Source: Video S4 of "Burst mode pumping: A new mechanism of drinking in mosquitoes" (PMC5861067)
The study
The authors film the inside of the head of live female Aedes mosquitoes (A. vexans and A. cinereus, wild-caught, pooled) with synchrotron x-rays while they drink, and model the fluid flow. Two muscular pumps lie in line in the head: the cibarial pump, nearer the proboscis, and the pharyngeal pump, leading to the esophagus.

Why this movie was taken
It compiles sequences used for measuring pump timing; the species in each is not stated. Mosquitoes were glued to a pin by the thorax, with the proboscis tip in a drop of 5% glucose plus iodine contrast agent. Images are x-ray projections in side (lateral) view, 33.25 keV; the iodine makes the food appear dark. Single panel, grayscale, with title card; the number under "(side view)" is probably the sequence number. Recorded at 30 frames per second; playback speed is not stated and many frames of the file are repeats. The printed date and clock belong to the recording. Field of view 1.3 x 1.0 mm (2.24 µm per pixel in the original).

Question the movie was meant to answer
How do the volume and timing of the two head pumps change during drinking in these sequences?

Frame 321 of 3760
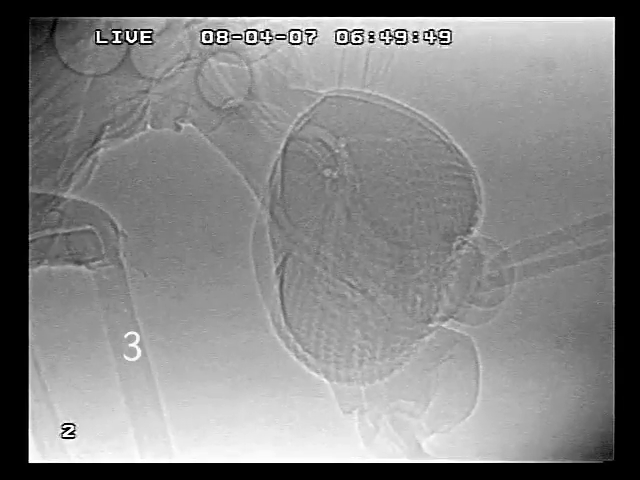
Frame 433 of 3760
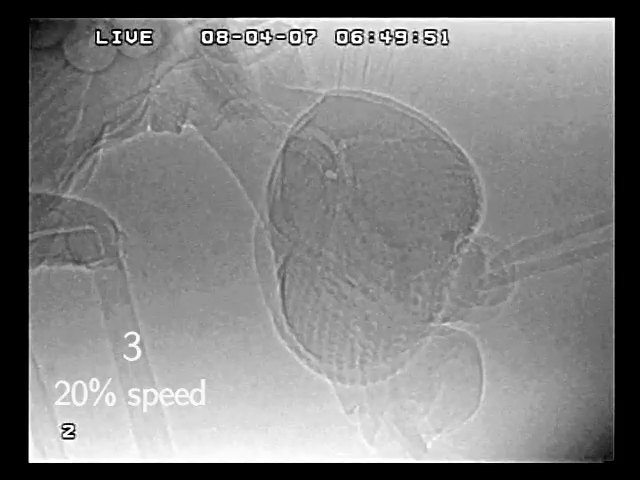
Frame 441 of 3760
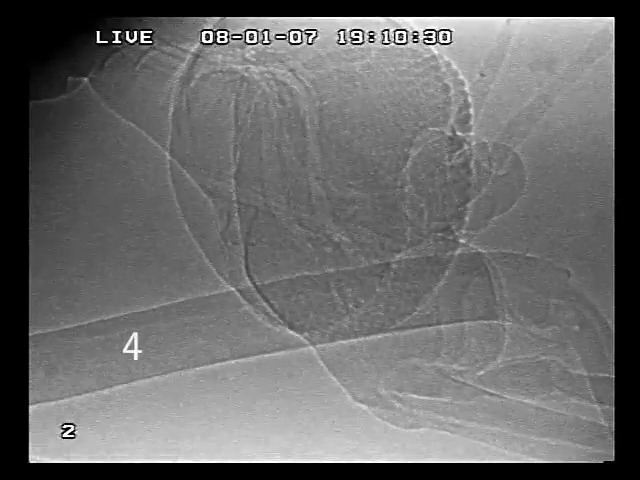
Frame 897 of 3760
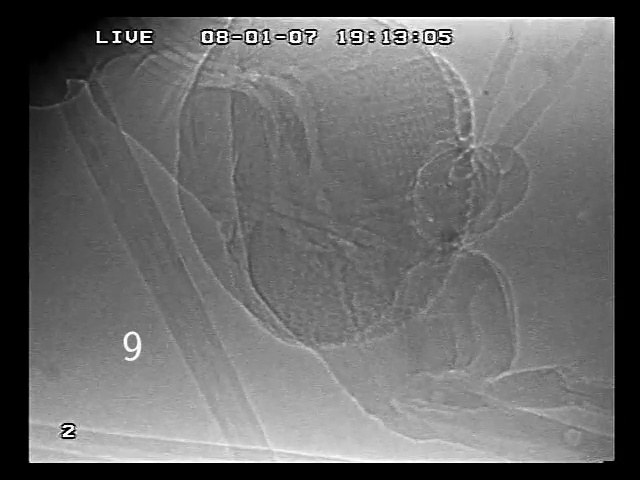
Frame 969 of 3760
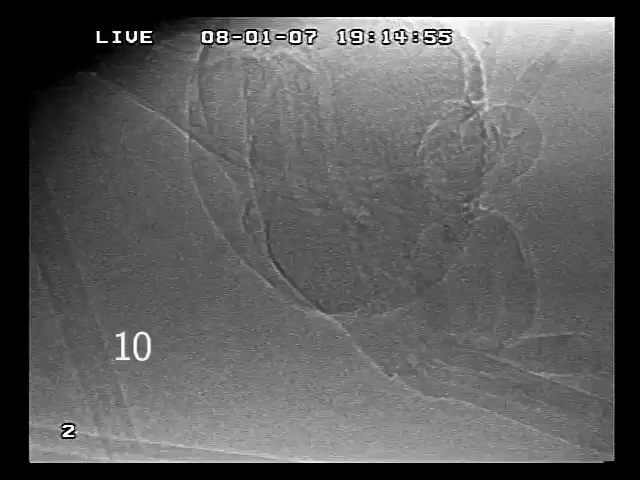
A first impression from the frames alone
Foregut gas moves back from the neck before the burst fills the pharynx. Seen: in recordings 19 and 21 a round pale outline near the neck slides back into the thorax and is gone before the pharynx fills (about 0.3 s before peak in 19). In recording 3 it vanishes before the bolus arrives. Recording 22 repeats recording 3, so this is three events, probably in one animal. The gas cannot have been pushed by the burst bolus itself. Inference: the foregut or a diverticulum may open or relax in advance, making the burst part of a longer foregut sequence. Small unseen strokes, thorax movement or abdominal pumping could also shift it.

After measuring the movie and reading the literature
Mosquito gullet clears as the big gulp fills
In four giant gulps, probably from one mosquito, gas bubbles in the gullet slid back toward the thorax from about 0.1-0.2 s before the throat pump visibly filled, and kept sliding while it filled, so the gulp itself cannot have pushed them.

What could not be shown comes first. The cause is untested, the four bubble events are probably from one animal, and no other movie clearly repeats them. The decisive control, many burst-free intervals in the same animal at full frame rate, is not in the files.

Mosquitoes sometimes replace small strokes with one large gulp. The first reader saw gas outlines at the neck slide back before the gulp. In the pixels this is real in 4 of 4 bubble events (3/22, 19, 20, 21), with thorax landmarks fixed within a pixel. Recording 22 is clearest. The interface stands still for about 0.2 s, then moves 49 px (about 110 µm) and stops when the pharynx is fullest. It is already moving at -467 ms, whereas both pumps darken clearly only at -280 ms. In all four events the lead on clear pharyngeal filling is one or two 93 ms samples. The motion then continues while the pump fills, so the reader's 'gone before the pharynx fills' is too strong. The paper's table puts cibarial start 153 ms before pharyngeal start in bursts, so the slide begins near the usual start of the pump cycle.

The gulp had not yet been ejected, so it did not push the bubbles. The paper's model has no esophageal flow until the pharynx contracts (Fig. 4), so this motion is outside the model.

Several measurements count against a general or active foregut phase. Liquid leaves the neck strongly only in 3/22, 20 and 21, weakly in five recordings, and not clearly in 2, 12, 17 and 26. In recording 3/22 the neck bubble had already gone back earlier, with the pharynx flat and the neck darkening, which fits a small stroke pushing liquid in behind it. Video S6 sequence 2, which I first counted as a repeat, has a pre-burst step of 3.8 grey against control steps up to 5.8. Sequence 6 shows no clearing. Recording 14 is a splice.

Two causes remain close. The foregut may empty or give way farther back as part of the burst cycle. Or the swelling pharynx may push haemolymph into the neck and squeeze the gullet; in 3/22 the motion does run with filling. The quarter of the movement that precedes clear filling favours the first, but only slightly at this sampling. No widening of the gullet was measured.

The paper reports air passing to the foregut, once just before a burst, but plots only the pumps. Three searches found no report of this timing. It is a modest lead.

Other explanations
Passive squeeze (about 30%): the expanding pharynx displaces haemolymph from a stiff head into the neck. For: in 3/22 displacement runs with filling and stops at its peak. Against: part of the motion precedes clear filling; pump noise is about 0.5-1 grey. Not tested. Small preceding strokes push liquid and gas (about 20%): for, dark liquid behind the bubble in rec 19 and the early slide in rec 3/22 with a darkening neck; 93 ms samples can miss a stroke. Against: in the slow clips of 3/22 the neck brightens rather than darkens during the slide. Abdominal pumping or other (about 10%): out of view. Head or thorax movement: not supported, landmarks fixed within 1 px. Splice of normal to slow play: explains rec 14 and the 2283-2290 jump of rec 20; no clock jump inside the slow clips of 3, 19, 20, 21, 22.

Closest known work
Nearest, PMC5861067 (opened; source paper): same recordings, air passed to the foregut and linked to bursts. New here: timing of foregut bubbles against pump filling, with motion while the model has zero esophageal flow. PMC4604556 (opened, passages only): x-ray study of the two pumps in Aedes togoi and Anopheles sinensis; posterior pharyngeal valve mentioned, no foregut motion in the passages read. PMC7616834 and PMC11616994 (not opened, openings of the abstracts only): Drosophila gut-brain and cibarial mechanosensory control of swallowing; different insect, no movement before filling in what I read. Three searches.

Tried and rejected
Rec 14's 0.4 s lead: a splice. S6 sequence 2 as a repeat, claimed in my first draft: withdrawn, its step is within the range of control steps. Automatic regions failed in several recordings. Template tracking failed for bubbles cut by the frame edge. The neck-edge tracker hits its limit at 179 px. Normal-speed clips (0.47 s per sample) are too coarse for the interface tracker. Continuous-mode correlation was uninformative. Neck regions were chosen from the post-burst darkening, which may favour a bright peak frame, so weak rises (3.5-6.5) are not counted as support. Missing: many burst-free intervals in the same animal, 30 frames per second tracking, and a view of thorax and crop.

